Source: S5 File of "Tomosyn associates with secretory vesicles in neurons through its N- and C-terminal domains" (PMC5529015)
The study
The authors image tomosyn, a regulator of secretion with no membrane anchor, in cultured mouse hippocampal neurons, and compare full-length protein with truncated or mutated versions to ask which parts determine where it is found.

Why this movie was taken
It shows one truncated version, "CC", which keeps only the C-terminal coiled-coil (SNARE) domain (residues 1047-1116) and lacks the large N-terminal WD40 part. Neurons grown on rat glia were infected with lentiviruses at day 1 in culture and filmed live at about day 14-15, at room temperature, with excitatory transmission blocked. Green: EYFP-tagged CC fragment. Red: synapsin-mCherry, a synaptic vesicle marker. The two colours were taken one after the other and are merged in a single panel. The caption gives 60 frames at 1 Hz; the file holds more frames (98), so exact timing per file frame is uncertain. No clock or scale bar is visible.

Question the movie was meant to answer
How is the CC fragment distributed along neurites over time, and how does its signal relate to that of synapsin, in both still and moving structures?

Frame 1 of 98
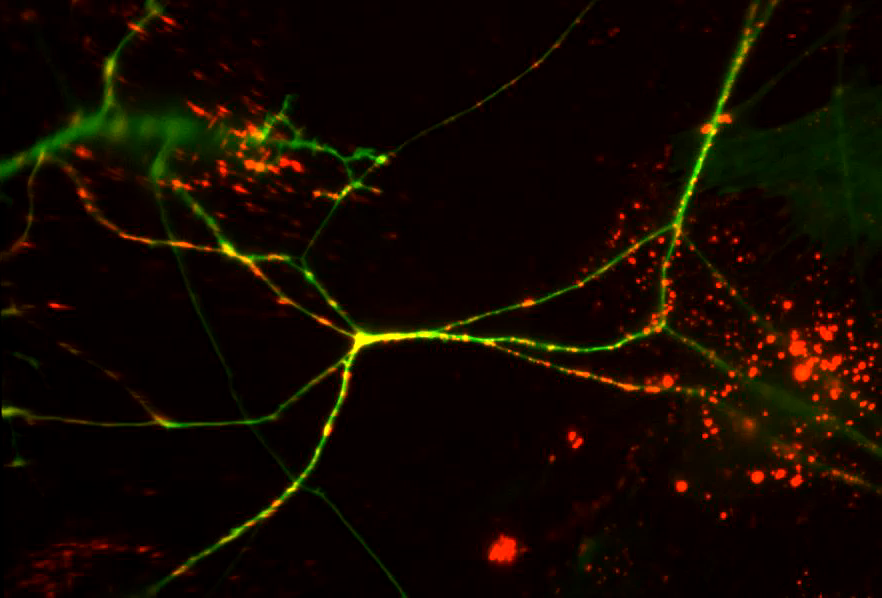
These are neurites of hippocampal neurons, about two weeks in culture, running over glia and meeting in a thick bundle before splaying into finer branches. In mature axons, synapsin coats the surface of synaptic vesicles, so synapsin-mCherry marks boutons where vesicles cluster, along with small vesicle packets that travel between boutons. Full-length tomosyn restrains secretion. Its C-terminal coiled-coil resembles a vesicle SNARE and can pair with syntaxin and SNAP-25, although whether it acts by simply competing with the vesicle SNARE is disputed [PMC10965968]. The CC fragment keeps only that domain, so the movie asks whether it alone places the protein at vesicle clusters and lets it move with them.

At the start, CC runs along the neurites as a nearly continuous signal, while synapsin is beaded along the same processes. Many beads sit on local CC brightenings, but CC also fills the stretches between them, and some of the brightening is synapsin signal leaking into the CC display. That pattern suits a soluble or membrane-spread pool with, at most, modest enrichment at boutons, and a thicker varicosity alone could brighten CC. One branch is synapsin-rich but CC-poor, perhaps reflecting unequal expression between axons. The round synapsin-channel bodies off the neurites probably lie in glia or debris. One frame cannot show which puncta move.

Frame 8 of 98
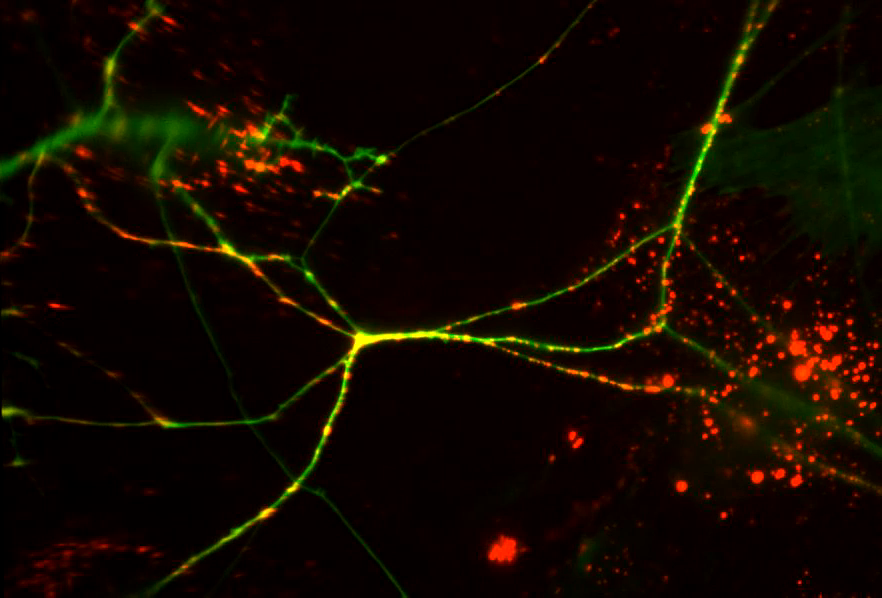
Most vesicle clusters hold their position over these few frames, as expected of boutons whose vesicles are held in place, but a few synapsin packets travel. The clearest is on the upper branch splaying from the thick bundle: a bright packet creeps toward the bundle in small, same-direction steps, covering roughly its own length, and a smaller packet well behind it moves the same way. They are probably groups of vesicles hauled along microtubules by motors, although recycling vesicles can also move between boutons on actin [PMC7578807]. Polarity is unknown, so I cannot call the movement anterograde or retrograde. On the thin upper axon, a faint packet and a brighter one both edge outward, away from the branched processes.

CC signal overlaps the moving packet, but CC also fills the axon ahead of and behind it, and no obvious CC gap or peak tracks the movement. That still fits a broadly spread pool better than a vesicle-bound one, though weak co-transport could hide in the background. On the lower neurite, two neighbouring synapsin spots join into one compact bright spot, possibly packets meeting at a bouton.

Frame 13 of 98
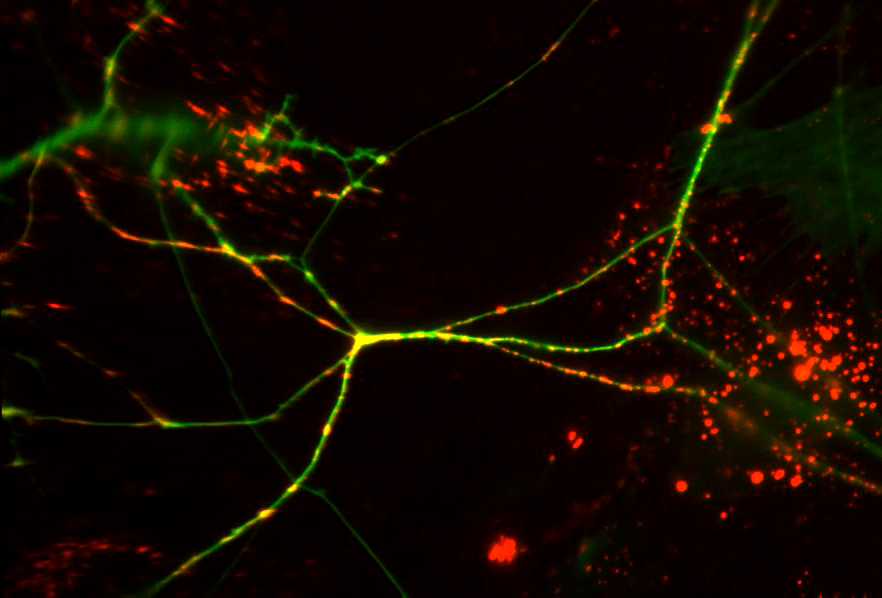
Vesicle transport continues along the same axons while most boutons keep their vesicles in place. The bright synapsin packet on the upper splaying branch keeps heading for the bundle without reversing, covering a little more than its own length. Its alternating near-stalls and advances could come from motors that pause or detach, but repeated frames in the file could produce them too. The smaller packet behind follows in the same direction at a similar pace.

On the thin upper axon, the outward-moving brighter packet divides in two. One part halts and stays put while the other runs further outward, as if some vesicles were captured at that site and the rest carried on. The fainter packet behind keeps moving outward toward the spot left behind. Their shared direction suggests directed transport, though axon polarity is still unknown.

CC overlaps these travelling packets but remains continuous along the axons around them, and the places they leave do not visibly lose CC. This again favours a widespread cytosolic or membrane-bound pool. A small vesicle-bound fraction remains possible, since its peak could be lost in that background.

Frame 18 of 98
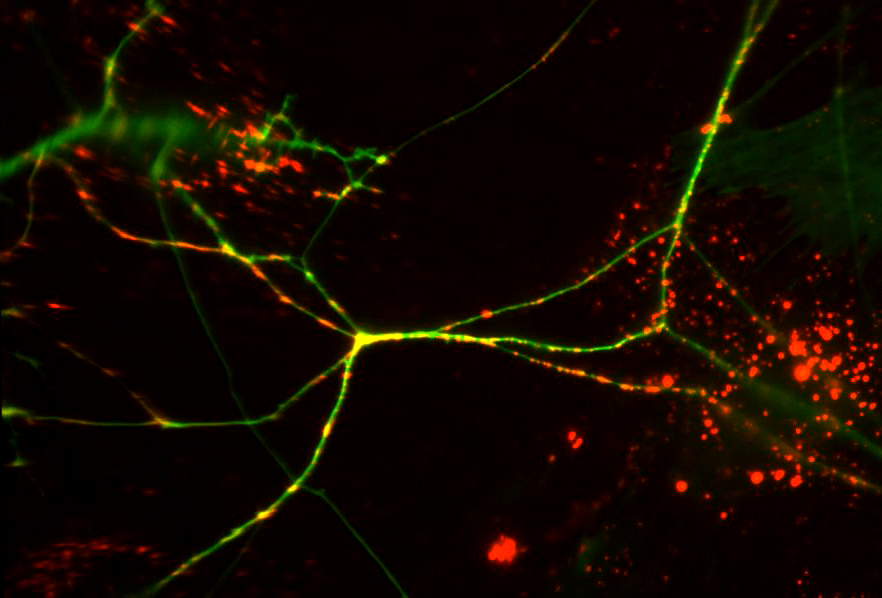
Transport is still carrying the bright synapsin packet on the upper splaying branch toward the thick bundle. It keeps its compact shape and never reverses, so its vesicles seem to travel as one unit. The two brief halts here coincide with halts in the packets on the thin upper axon. The near-stalls are therefore more likely repeated file frames than motor pauses, and the underlying movement looks fairly steady. The smaller packet behind it advances faster and is gaining.

On the thin axon, the faint trailing packet keeps moving outward and comes close behind the spot that stopped, though it is still separate. The part that had run ahead has halted and, if anything, edges back inward, while weaker synapsin spreads further outward. Vesicle material on this axon is therefore dispersing into several small groups rather than moving as one packet.

CC still fills the branch where the bright packet had been, and no distinct CC peak accompanies it into the new position. That further supports a pool spread through cytosol or axonal membrane, without excluding weak vesicle binding. Most boutons stay put.

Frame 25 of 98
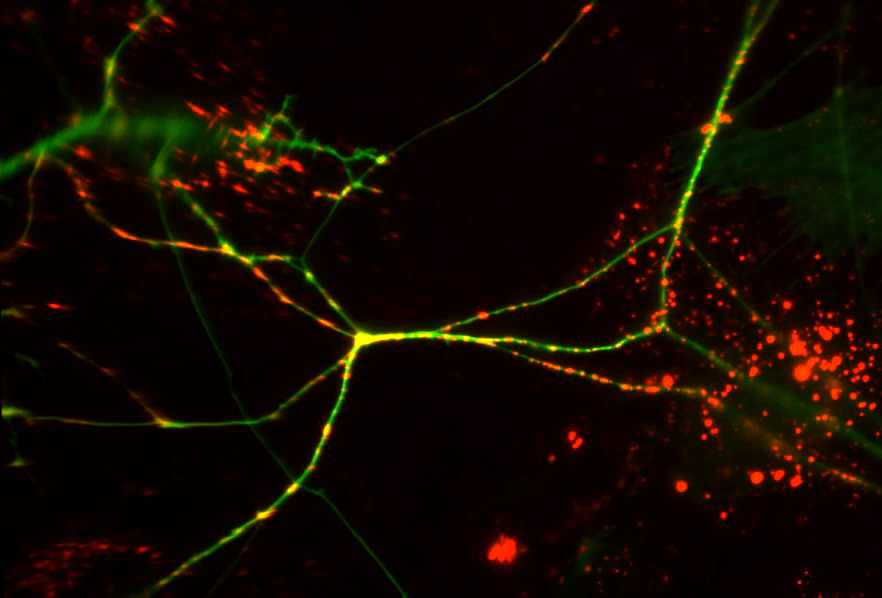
The thin upper axon now carries synaptic vesicles both ways. A bright synapsin packet enters at the edge of the field and starts inward, although so far only a small step shows its direction. Meanwhile the faint outward packet reaches the stationary spot, briefly brightens it, and a similar faint packet then continues outward beyond it. It has probably passed the resident vesicles, though exchange with them is possible.

On the upper splaying branch, the bright packet advances only slightly toward the bundle. The smaller packet behind it moves the same way several times farther, narrowing the gap. Repeated file frames cannot explain that difference, so the packets probably differ in motor engagement or local tethering. At the far end of the bundle, where the CC-bright middle neurite continues, synapsin gathers and small bright packets begin to leave outward.

The packet entering the thin axon is informative because CC is dim there, yet no matching CC peak is obvious. That argues against strong CC enrichment on moving vesicles, although weak binding remains possible. Most boutons stay unchanged.

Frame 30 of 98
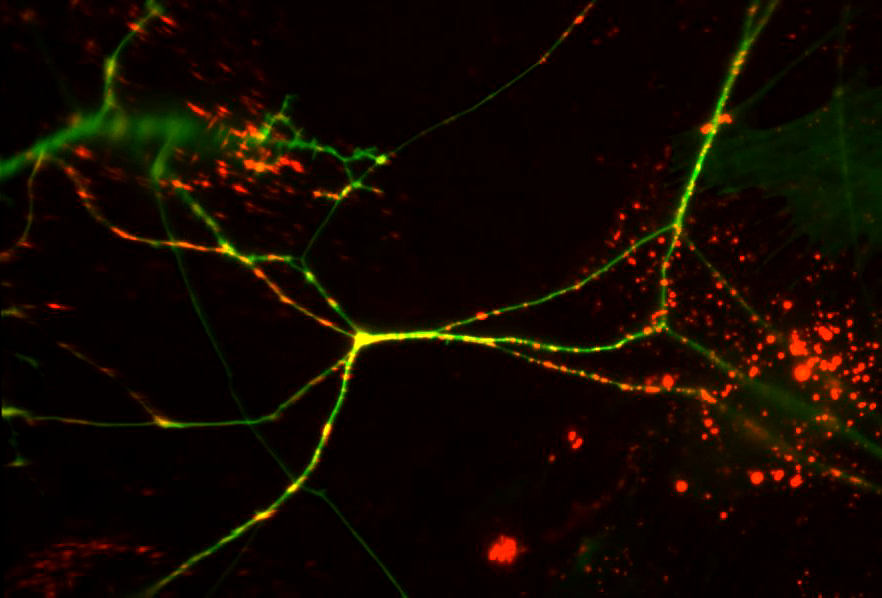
The thin upper axon is carrying synaptic vesicles in both directions at once. The bright synapsin packet that had just entered moves further in by about its own length, while the faint outward packet continues toward it. The resident spot stays fixed, but a weak bead begins to separate on its inner side. Vesicle groups on one axon therefore take opposite directions, as expected if they engage opposing motors, although axon polarity remains unknown.

On the CC-bright middle neurite beyond the bundle, small packets run outward past resident boutons and cover more ground than any other packet here. On the upper splaying branch the bright packet barely advances, so weaker motor engagement or local tethering is likely, and the smaller packet has almost caught it. Synapsin beads also rearrange beyond the far branch point.

CC remains continuous, and no clear CC peak advances with the incoming packet. The faint rise in the CC channel at the packet is no larger than at CC-free glial bodies, so it is display leakage from synapsin. Any vesicle-bound CC is therefore minor.

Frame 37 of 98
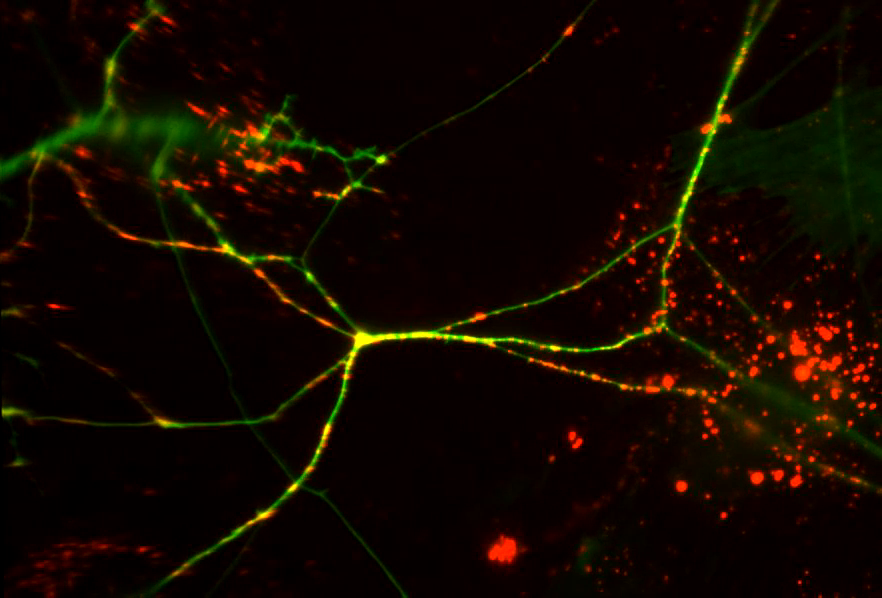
On the upper splaying branch, the faster small vesicle packet overtakes the bright, nearly stationary one. Its synapsin first joins the outer side of the bright packet, then a similar spot emerges on the side toward the bundle. The simplest reading is passage on another track, although the packets could also have fused and released vesicles. Either way, whatever holds the bright packet does not block the axon.

On the thin upper axon, the incoming packet moves in by somewhat more than its own length, and the faint outward packet passes it and reappears on its outer side. A weak bead ahead of them draws inward, away from the fixed resident spot. Such crossings point to packet-by-packet motor engagement rather than bulk flow. On the CC-bright middle neurite, the outward packets reach the next resident bouton. On the lower neurite, a packet enters from the field edge and another leaves the side-branch bouton toward the bundle.

CC shows no clear peak advancing with these packets and stays continuous elsewhere, consistent with a largely dispersed pool.

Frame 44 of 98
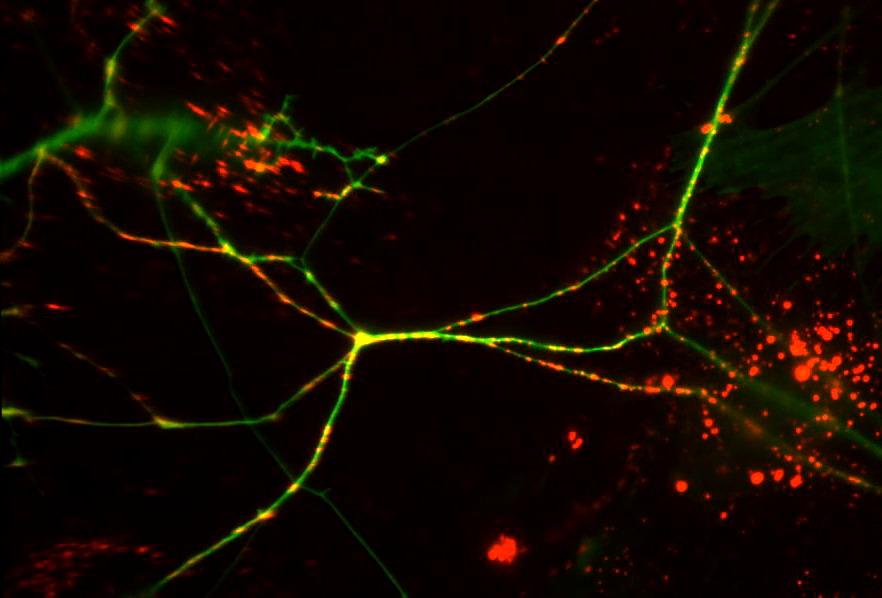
The vesicle packet that overtook the bright one on the upper splaying branch now pulls clear of it and heads for the bundle, while the bright packet stays nearly stalled. Since another packet moves freely on the same stretch, the hold on the bright packet is specific to it, probably local tethering or weak motor engagement.

On the thin upper axon, the incoming synapsin packet again advances by about its own length without reversing and keeps much the same size and brightness. The resident spot ahead of it stays fixed, but a weak bead beyond that keeps drifting inward. The synapsin behind it at the field edge includes the faint outward packet, still leaving. On the CC-bright middle neurite, small packets continue outward past resident boutons. Synapsin beads on the faint neurite descending from the far branch point also become more distinct.

CC stays continuous along the neurites, and no obvious peak advances with the incoming packet even in this CC-poor axon. Any vesicle-bound fraction therefore still appears small.

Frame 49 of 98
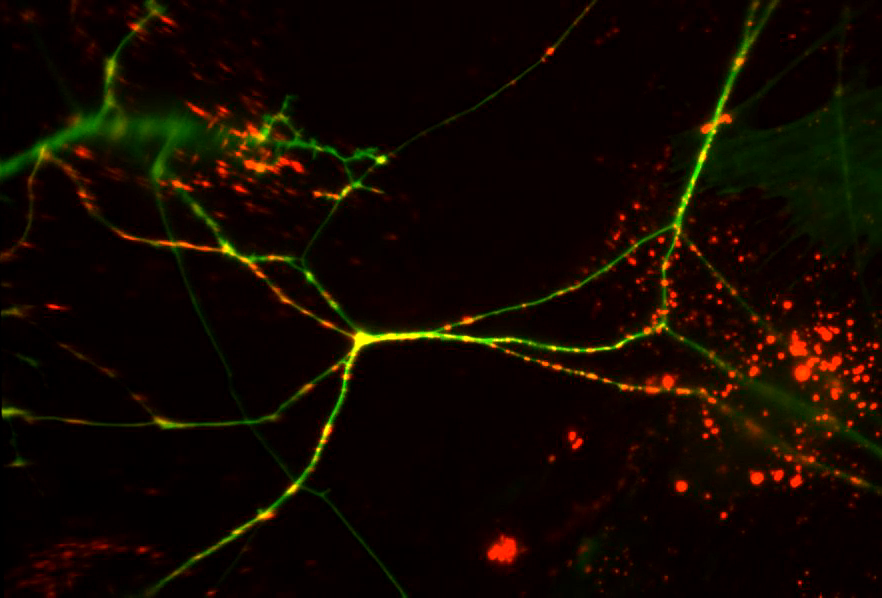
The synaptic vesicles on the upper splaying branch have probably re-engaged motors. After nearly stalling, the bright synapsin packet makes several small steps toward the bundle, covering most of its own length, while the bead farther out on the same branch stays put and the smaller packet ahead nears the bundle. This resumption suggests that whatever held the packet, a local tether or weak motor engagement, was temporary.

On the thin upper axon, the incoming packet barely moves at first, then advances inward by nearly two lengths over the last few frames and reaches the resident spot. It now looks brighter and more compact, perhaps because vesicles have joined, though overlap or focus could do the same. Behind it, a second, fainter packet enters at the field edge and moves inward. On the faint neurite descending from the far branch point, a bright packet sets off away from that point.

CC stays continuous along both axons, with no distinct peak accompanying either advance. This still points to a mostly dispersed cytosolic or axonal-membrane pool, although the dim axon could hide weak vesicle binding.

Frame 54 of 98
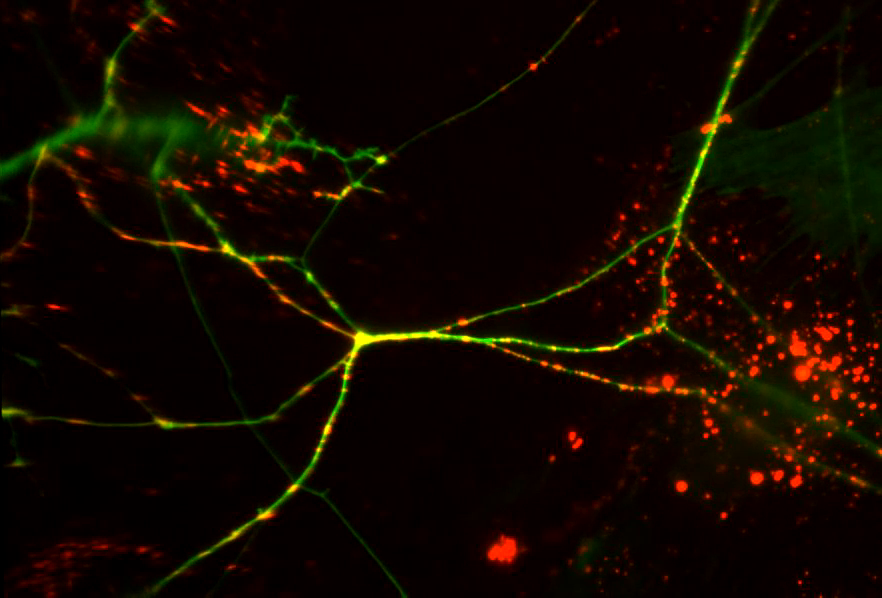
Motors are probably still driving synaptic vesicles inward along the thin upper axon, now quickly. The bright synapsin packet advances by more than two of its own lengths without reversing and passes the resident spot, which stays where it was and now lies behind it. Passing without visible pickup suggests the resident vesicles are held independently of the travelling ones. The weak bead well ahead keeps moving inward too, but more slowly, so the gap narrows. The fainter second packet near the field edge also moves inward.

The packet on the upper splaying branch makes only slight progress toward the bundle over the same interval, again pointing to local differences in motor engagement or tethering. On the CC-bright middle neurite and on the faint neurite below the far branch point, small packets keep moving away from the bundle. On the faint process beside the lower neurite, a synapsin spot appears farther from the field edge, perhaps another small packet travelling inward.

CC remains continuous along the axons, with no clear peak advancing with the bright packet through the CC-dim axon. Strong CC enrichment on moving vesicles still looks unlikely.

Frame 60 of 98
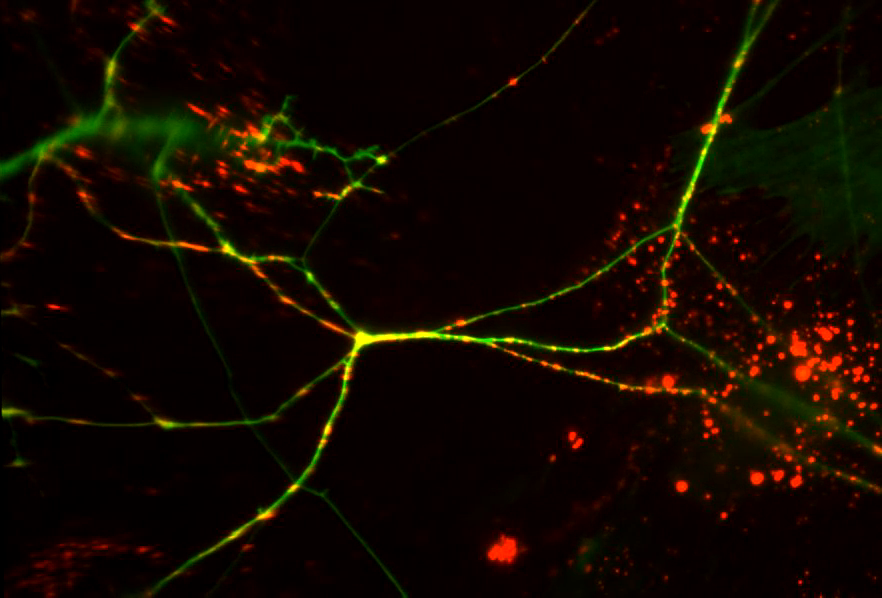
Motors are probably still hauling the bright vesicle packet inward along the thin upper axon. The compact synapsin packet advances in three near-equal steps, each followed by an unchanged frame. That regular pairing points to duplicated frames, so its travel is effectively steady, and its step-like pauses should not be read as motors detaching. The resident spot it passed stays in place as the gap widens, so those vesicles are not part of the moving unit. The weak bead ahead also moves inward, but more slowly, and the bright packet is closing on it.

The packet on the upper splaying branch is stalled over the same interval, which supports local tethering or weak motor engagement there. On the CC-bright middle neurite, packets travelling outward approach the far branch point. On the faint process beside the lower neurite, the synapsin spot appears farther inward, suggesting continued transport.

CC remains continuous along the neurites, and no distinct peak follows the bright packet across fresh stretches of CC-dim axon. Its distribution still looks largely independent of moving vesicles, though weak binding could escape detection.

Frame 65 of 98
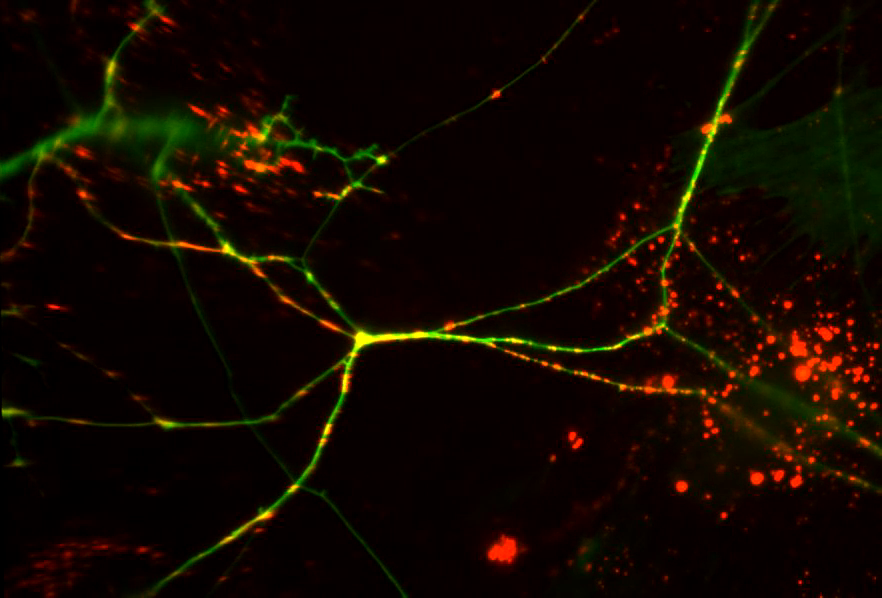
Motors have probably re-engaged the vesicles on the upper splaying branch: after its stall, the synapsin packet again creeps toward the thick bundle, covering about its own length without reversing. This second restart supports a temporary tether or weak motor engagement rather than permanent capture at a bouton. The bright packet on the thin upper axon continues inward over the same interval, travelling nearly twice as far. Both advance on the same alternating frames, so the shared stepping still looks like frame duplication, while the speed difference is probably real.

The faster packet has now reached a weak synapsin bead that lay just ahead of it, and the two can no longer be separated. It may be picking up those vesicles or simply passing them.

CC shows no distinct peak following either packet and no gap where they were. Even on the CC-dim axon, the fragment still behaves mainly as a dispersed cytosolic or axonal-membrane pool, with weak vesicle binding not excluded.

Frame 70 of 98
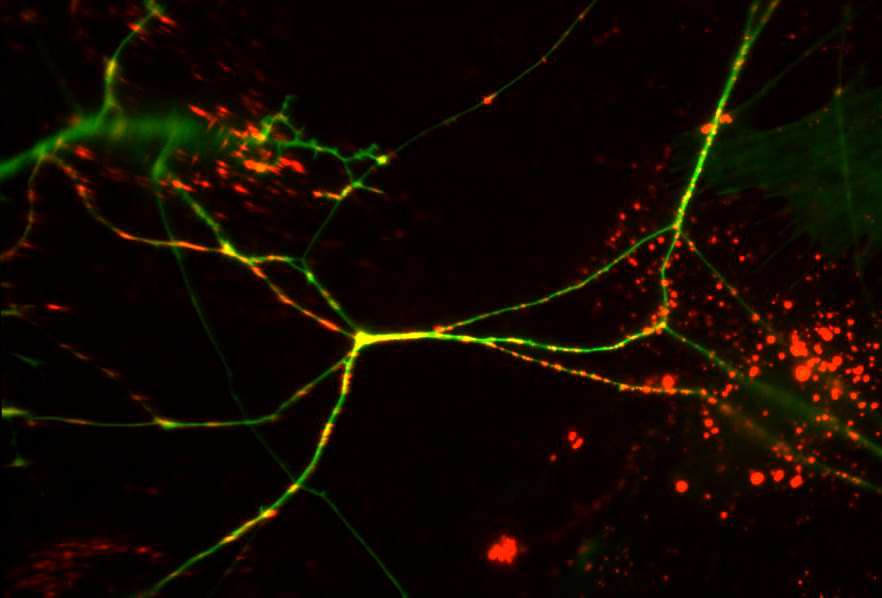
Motors are probably now bringing the vesicles on the upper splaying branch to the mouth of the thick bundle. The synapsin packet creeps at first, then takes its largest step at the end and reaches the point where its axon joins the others. Over the whole interval it covers about as much ground as the bright packet on the thin upper axon, so the roughly twofold speed difference I noted earlier was temporary. That fits changing motor engagement or release from a local tether better than one packet being inherently slow.

On the thin axon, the packet continues inward without reversing, and the resident bead farther out stays put. By the end the packet trails a short extension on its outer side, where the weak bead it met would lie, so it is probably passing those vesicles rather than absorbing them. On the faint neurite below the far branch point, another packet keeps moving away from the bundle.

CC stays continuous on both axons, with no clear travelling peak. At the bundle, synapsin-CC overlap becomes less informative because several CC-bright neurites converge there, so the CC-dim thin axon remains the better test of vesicle binding.

